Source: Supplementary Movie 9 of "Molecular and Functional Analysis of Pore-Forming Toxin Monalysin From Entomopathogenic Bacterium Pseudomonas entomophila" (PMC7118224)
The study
The authors purify the toxin Monalysin from the insect-infecting bacterium P. entomophila, cleave it with trypsin to give "active-Monalysin", and examine its toxicity, its electrical activity in artificial membranes and its structure by high-speed atomic force microscopy (HS-AFM).

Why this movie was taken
It is the high-magnification view of active-Monalysin in an artificial lipid membrane (DOPC/DOPS/biotin-cap-DOPE, 7:2:1) formed on a PDMS surface. There are no cells and no fluorescence: a vibrating tip scans the sample in liquid, and colour shows height (darker is lower, brighter is higher; scale 0–7 nm). Single panel after an opening title card. Scanned area 30 × 30 nm, 150 × 150 pixels (0.2 nm per pixel), one image every 330 ms, played at 6 frames/s. A clock in seconds is printed at lower right, reading 19.14 s in the last frame. Each image is built up by scanning, so movement during a scan can distort shapes.

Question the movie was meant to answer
What do the shape and fine structure of active-Monalysin in a lipid membrane look like at high magnification, and do they vary over time?

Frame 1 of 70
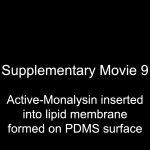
The system is Monalysin, a pore-forming toxin that Pseudomonas entomophila uses against the insect gut, acting here on a bare lipid bilayer with no cells or receptors. From earlier structural work, Monalysin is a β-barrel toxin of the aerolysin type, stored as an inactive pro-form in which two disk-shaped nonamers sit face to face, their membrane-spanning segments shielded. Proteolysis removes the N-terminal propeptide. The rings are then thought to separate, and each subunit contributes a β-hairpin to a barrel that pierces the membrane; leakage through such pores stresses or kills gut cells. Here trypsin stands in for the natural protease, and the DOPC/DOPS bilayer, with its negatively charged DOPS, provides the target.

The experiment asks what an active-Monalysin assembly looks like in the membrane, whether its ring and subunits can be resolved, and whether they hold still or rearrange from scan to scan. A tip feels only the exposed surface, so a central dip would suit a pore lumen but would not prove that it crosses the bilayer.

The toxin's present state is still unknown: this frame is only the title card, which states that active-Monalysin is inserted into the membrane, without yet showing any protein or lipid.

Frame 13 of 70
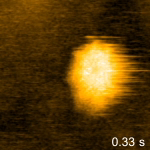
A single active-Monalysin assembly now stands out of the lipid bilayer, already in place at 0.33 s, so how it bound and inserted is not recorded here. It is roughly 13 nm wide and 15 nm long near its base and rises about 5 nm above the membrane, which carries only a gentle relief of its own. Even allowing for tip broadening, that is too large for one processed subunit of about 27 kDa (PMC3182943), and it suits an oligomer, probably a ring of the kind released when the paired disks separate.

The assembly's high top carries a few taller patches around a central dip only about 0.3 nm deep. This could be the mouth of a lumen, but one scan of so shallow a dip establishes neither an open pore nor a ring, and individual subunits cannot be counted. The ragged trailing side probably reflects the tip losing contact as it descends, so the oval outline should not be read as a true asymmetry of the toxin.

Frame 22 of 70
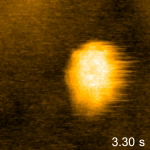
The Monalysin assembly stays put and intact for about three seconds. It keeps its size, its height above the bilayer and the same blunt, angular flank, and its position shifts by well under 1 nm. The faint height pattern of the surrounding membrane shifts with it, so the small displacement is sample drift and the toxin itself keeps its place. A protein diffusing freely in fluid lipid would leave a 30 nm window within a fraction of a second, so something is holding this one, probably contact with the PDMS support under the membrane, or neighbouring toxin beyond the field. This steadiness suits firm insertion, but does not prove it, since a firmly adsorbed oligomer would also stay. A single shallow line crosses the body at 2.97 s and is gone one scan later.

On the top of the assembly, small patches flicker from scan to scan within the noise, but two features last: one side of the top stays about 0.2–0.3 nm taller, and a central dip about 0.2–0.3 nm deep lies at the same place on the protein in every scan. This makes a ring with a central opening somewhat more plausible, although an irregular tip could imprint such a dip. Subunits still cannot be counted.

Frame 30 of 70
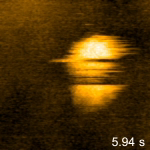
The Monalysin assembly holds its place, size and height for about two more seconds, then is disturbed over two successive scans. Brief breaks appear along its upper end at 4.29 and 4.95 s. At 5.61 s a low shelf, little more than 1 nm above the membrane, borders that end, while the lower end drops abruptly to a similar low level. At 5.94 s breaks cut across the body itself. Over about 27 scan lines, some 60 ms, successive lines meet it at reduced height or almost at membrane level, and beyond them the protein is again tall. Each line takes about 2 ms, so these switches are far faster than the 330 ms image, and the stripes are not gaps in the protein.

The surrounding bilayer stays normal along the same lines, which argues against a general tip failure. One streak also reaches roughly 3 nm beyond the usual flank. The assembly may be rocking or hopping, perhaps pushed by the tip. Tip tracking lost only over the tall protein, partial dissociation, or loose material passing between tip and protein remain possible. The shelf just before the breaks would suit loose material, but one sequence cannot show that the two are linked.

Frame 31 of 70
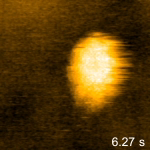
The Monalysin assembly is whole again one scan later, so the disturbance was brief and reversible. The lines that met reduced or near-membrane height at 5.94 s now cross continuous, tall protein over the same footprint of roughly 12 by 15 nm, at the same place relative to the surrounding membrane to within about 0.5 nm. Loss of subunits is now unlikely, because they would have had to rebind in the same place within about a third of a second. A rigid oligomer that rocked or hopped and settled back would fit, but a short loss of tip tracking explains the return to an unchanged body and site at least as simply, and the assembly may never have moved.

Small breaks and a sub-nanometre step along the flank suggest that uneven tip contact, or slight rocking, continues. The low shelf is gone and the lower end has its usual gradual slope again. That slope is the same as before the disturbance, so it gives no sign of a new tilt. The shallow central dip is again in its usual place, with no countable subunits.

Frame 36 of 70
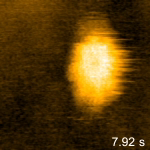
The Monalysin assembly stays intact for five more scans, then low material again appears against its upper end. From 6.27 to 7.59 s its footprint and height barely change, apart from a few streaks past that end at 6.93 s. At 7.92 s a shelf about 7 nm wide extends roughly 4 nm beyond the usual edge, between 1 and 2 nm above the bilayer against about 5 nm for the toxin's top. It persists over about 20 successive scan lines, or some 40 ms, so it is not single-line noise. It resembles the shelf seen at the same end at 5.61 s, but reaches further.

The main body is not visibly smaller, so the shelf is probably not a piece split from it. A small mobile toxin species pausing against the oligomer is one possibility. The oligomer leaning outward and then righting itself during the scan is another, and the sharp flank step just below the shelf would fit that. Material carried on the tip is a third. The return to the same end means that the site or the scan favours it, but does not decide between them.

The shallow central dip remains, about 0.2 nm deep and no clearer than before, so it continues to favour a ring without resolving subunits.

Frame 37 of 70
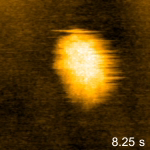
The Monalysin assembly appears slanted because the whole sample slides sideways under the tip during this one scan; the toxin is not pivoting. Its upper end is displaced by roughly 3.5 nm and its lower end by about 1.5 nm, and the membrane relief on both sides of it is displaced in step: hardly at all below the lower end, increasing line by line to about 4 nm beyond the upper end. That gradient is what a continuous slide during a scan running from lower to upper end would produce. The oligomer therefore keeps its place in the membrane while membrane and support move together, by drift or a scanner shift. Its size, tall top and blunt flank corner are kept, as expected of one intact oligomer that is simply carried along.

The low shelf is gone, leaving membrane-level height apart from a streak a few scan lines thick, about 10 nm wide, just beyond the same end. The shelf was therefore not stably attached material. A small mobile toxin species that left, an excursion of the oligomer and material on the tip all remain possible, and the sample shift could itself have removed such material.

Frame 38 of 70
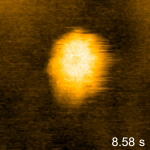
The Monalysin assembly looks upright again, but it has not swung back: the sideways slide is over, and the toxin now sits about 4 nm from where it was seen at 7.92 s. The lower end has caught up, by a further 2–3 nm, with an upper end that had nearly finished moving in the previous scan. The membrane relief is displaced by the same 4 nm from edge to edge of the field, so membrane, support and toxin moved as one. The unchanged size and shape after this shift again suit an intact oligomer, held firmly enough to keep its place in the membrane, and give no evidence of rocking or of an end partly released.

The detached streak is also gone, leaving only a small projection continuous with the upper end, so nothing lasting was added.

The tallest part carries a shallow dip about 1–2 nm wide and about 0.3 nm deep, at the same place on the protein as before the shift. A feature that travels with the protein across the field is not a fixed pattern of the scanner, which modestly strengthens the case for a ring-like top. A tip imprint would travel too, so the dip does not establish an open pore, and subunits remain uncountable.

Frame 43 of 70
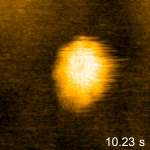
The Monalysin assembly stays one intact oligomer at a fixed place in the membrane while the sample drifts about 2 nm under the tip over 1.65 s. The gentle membrane relief provides a landmark: it moves with the toxin both sideways and along the toxin's length, and the two stay aligned to within about 0.3 nm. The motion therefore reports no diffusion, creep or rocking of the protein. No side material like that around 8 s returns.

The upper end steps inward by roughly 1 nm between 9.24 and 9.57 s, and the membrane steps with it by about the same amount. The lower end briefly looks blunt at 9.57 s and largely regains its taper by 9.90 s. Foreshortening while the sample moved during that scan probably explains this better than subunit loss, since length and height recover.

The shallow central dip stays in each of these scans, about 0.2–0.3 nm deep, at the same place on the body, and one side of the top stays slightly taller throughout, so that asymmetry is a lasting feature and not a new tilt. Both support a persistent surface form with a ring-like top, but the tip may contribute to each, and lumen depth and subunit number remain unresolved.

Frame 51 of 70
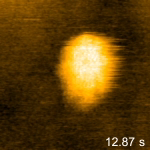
The Monalysin assembly keeps its place in the membrane and its size over these 2.64 s. In the field it moves back toward its upper end by about 1.3 nm and sideways by less than 1 nm, but the membrane relief follows the same path, so variable sample drift accounts for the reversal and there is no sign of the oligomer wandering in the lipid.

Brief, low material appears beyond its upper end at 10.56 and 12.54 s, and faintly, about half a nanometre high, beyond its lower end at 11.88 s, each gone by the next scan. A small mobile toxin species passing by could produce this at both ends, as could very fast excursions of the oligomer or material on the tip. The band crossing membrane and field alike at 12.54 s, about 1 nm high and six scan lines thick, is a tip disturbance, which weakens that scan as evidence.

The central dip stays about 0.2–0.35 nm deep, with no trend beyond the noise, giving no evidence of pore opening or closing.

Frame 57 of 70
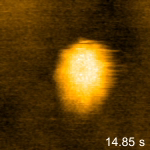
The Monalysin assembly stays one intact oligomer through these two seconds, with length and width unchanged at about 15 by 12 nm. It shifts roughly 1 nm in the field toward its lower end, and the surrounding membrane relief shifts by the same amount in the same direction, so the sample is drifting and the toxin remains fixed in its membrane.

A low shelf, about 1.5 nm above the membrane, borders the upper end at 13.86 s and has largely gone by 14.19 s. It lies at the same end as the shelves at 5.61 and 7.92 s and again leaves nothing attached. At 14.19 s one scan line, about 2 ms, drops to roughly half height across the oligomer's full width, and the tall top ends abruptly there. The protein continues below at the same site, so lost tip tracking or a quick hop fits better than dissociation. As around 5.9 s, a break follows a shelf within one scan, which may mean that loose material disturbs the tip or the protein, though so few events could coincide by chance.

The shallow dip persists in every scan, with an outline that varies near the noise and looks elongated at 14.19 s. This supports a ring-like top, but gives no reading of pore gating, and subunits remain uncountable.

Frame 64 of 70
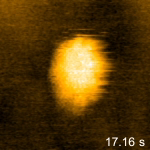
The Monalysin assembly remains one intact oligomer fixed in its membrane while the sample drift reverses. In the field it moves a little further toward its lower end until about 15.5 s, then returns by roughly 1.4 nm toward its upper end by 17.16 s, while shifting gradually sideways by about 1 nm. The membrane relief makes the same movements, reversal included, and toxin and relief stay aligned to within a few tenths of a nanometre. The oligomer is therefore not wandering. Its size and height stay nearly constant.

Thin streaks appear beyond the lower end at 15.51 s and beyond the upper end at 16.50 and 17.16 s, again leaving nothing attached. Each spans only a scan line or two, so rapid hops of the oligomer, a passing toxin species or tip noise all remain possible.

The shallow dip stays at its usual place, about 0.2 nm deep, and the same side of the top is taller throughout by about 0.4 nm. The small changes in its outline are near noise and show neither tilting, gating nor countable subunits.

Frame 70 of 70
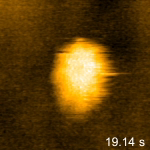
The Monalysin assembly ends the record as it began, one tall oligomer at the same place in its membrane. Its last apparent movement, roughly 1 nm toward its lower end by 19.14 s, is shared by the membrane relief and so is sample drift once more. Its lower end looks blunt and about 1 nm shorter at 17.49–17.82 s and regains its taper by 18.15 s. This recovery again argues against subunit loss, and distortion during scanning probably contributes. The one-line notch and sideways streak at 19.14 s are too brief to count as structural change.

The shallow dip, about 0.3 nm deep, is clear at 17.82 and 18.48 s, and the same side of the top stays taller. Across 19 s the dip has recurred at one place on the protein in every undisturbed scan, even after the sample shifted by 4 nm, which makes a ring-like oligomer more plausible, although an irregular tip could imprint a lasting dip. The assembly keeps both its form and its place; subunit number, membrane-spanning depth, an open lumen and gating remain unresolved.

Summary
Monalysin is a pore-forming toxin. From earlier work, proteolysis removes a propeptide, and ring oligomers then thread a β-barrel through the target membrane, making it leak. Here trypsin-activated toxin sits in a bare lipid bilayer. One assembly, about 12 by 15 nm at its base and 5 nm above the membrane, is already in place at 0.33 s, so neither assembly nor insertion was recorded. A low shelf borders its upper end at 5.61 s and breaks cut across its body at 5.94 s, yet it is whole one scan later, which makes lasting subunit loss unlikely. A larger shelf appears at the same end at 7.92 s and is gone at 8.25 s. During that scan the whole sample slides about 4 nm sideways, so the toxin looks slanted, then upright at 8.58 s in its new position. Until 19.14 s it drifts by 1–2 nm with reversals. The membrane's own relief makes all these movements too, so the toxin stays fixed in the membrane to within a few tenths of a nanometre. It is probably held by the support or by crowding beyond the field.

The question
This movie answers partly. In the membrane, active-Monalysin appears as a single tall, oval, tapered assembly that keeps its overall size for 19 s (compare 12.87 and 19.14 s). The taper and ragged flank may come from the tip rather than the protein. Fine structure is a central dip about 0.25 nm deep inside a rim about 3 nm across, with one side of the top lastingly taller. The dip lies at the same place on the protein in every undisturbed scan (for example 8.58, 17.82 and 18.48 s). Smaller patches flicker near the noise. Averaging the scans leaves an outline with roughly eight lasting but unevenly spaced bumps, which the tip could also shape, so eight and nine subunits cannot be told apart. The striking outline changes are not changes of the toxin's form: the slant at 8.25 s is sample motion, and the breaks at 5.94 s recovered at once. An open lumen, membrane-spanning depth and gating are not shown.

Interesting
1. The assembly kept its place relative to the membrane relief even when the sample shifted by 4 nm. I am fairly confident that it did not diffuse. In the lower-magnification companion movie (Supplementary Movie 8), toxin particles likewise keep their places on a membrane patch for several seconds. What holds them is uncertain: the PDMS, neighbouring toxin or stiff lipid. Imaging on pore-spanning membranes without support and at lower toxin density would separate these.

2. Low shelves at the upper end at 5.61 and 13.86 s were each followed, one scan later, by breaks in the body (5.94 and 14.19 s), and the shelf at 7.92 s by the sample shift. Loose material, perhaps a small toxin species, may have come between tip and protein. My confidence is low, because three events could coincide by chance and the oligomer itself could have hopped. Washing out unbound toxin, comparing trace with retrace, and rotating the scan direction would test this.

3. The central dip is persistent but very shallow. It could be the mouth of a lumen that the tip cannot enter; the related lysenin pore is only 1.6–2.5 nm wide (PMC4865846). My confidence that it belongs to the protein is moderate, since an irregular tip would leave the same mark in every scan. Repeating the view with different tips, and imaging several assemblies at different orientations, would decide. In the companion movie of active toxin on mica (Supplementary Movie 3), rings with a central hole are plainly visible.

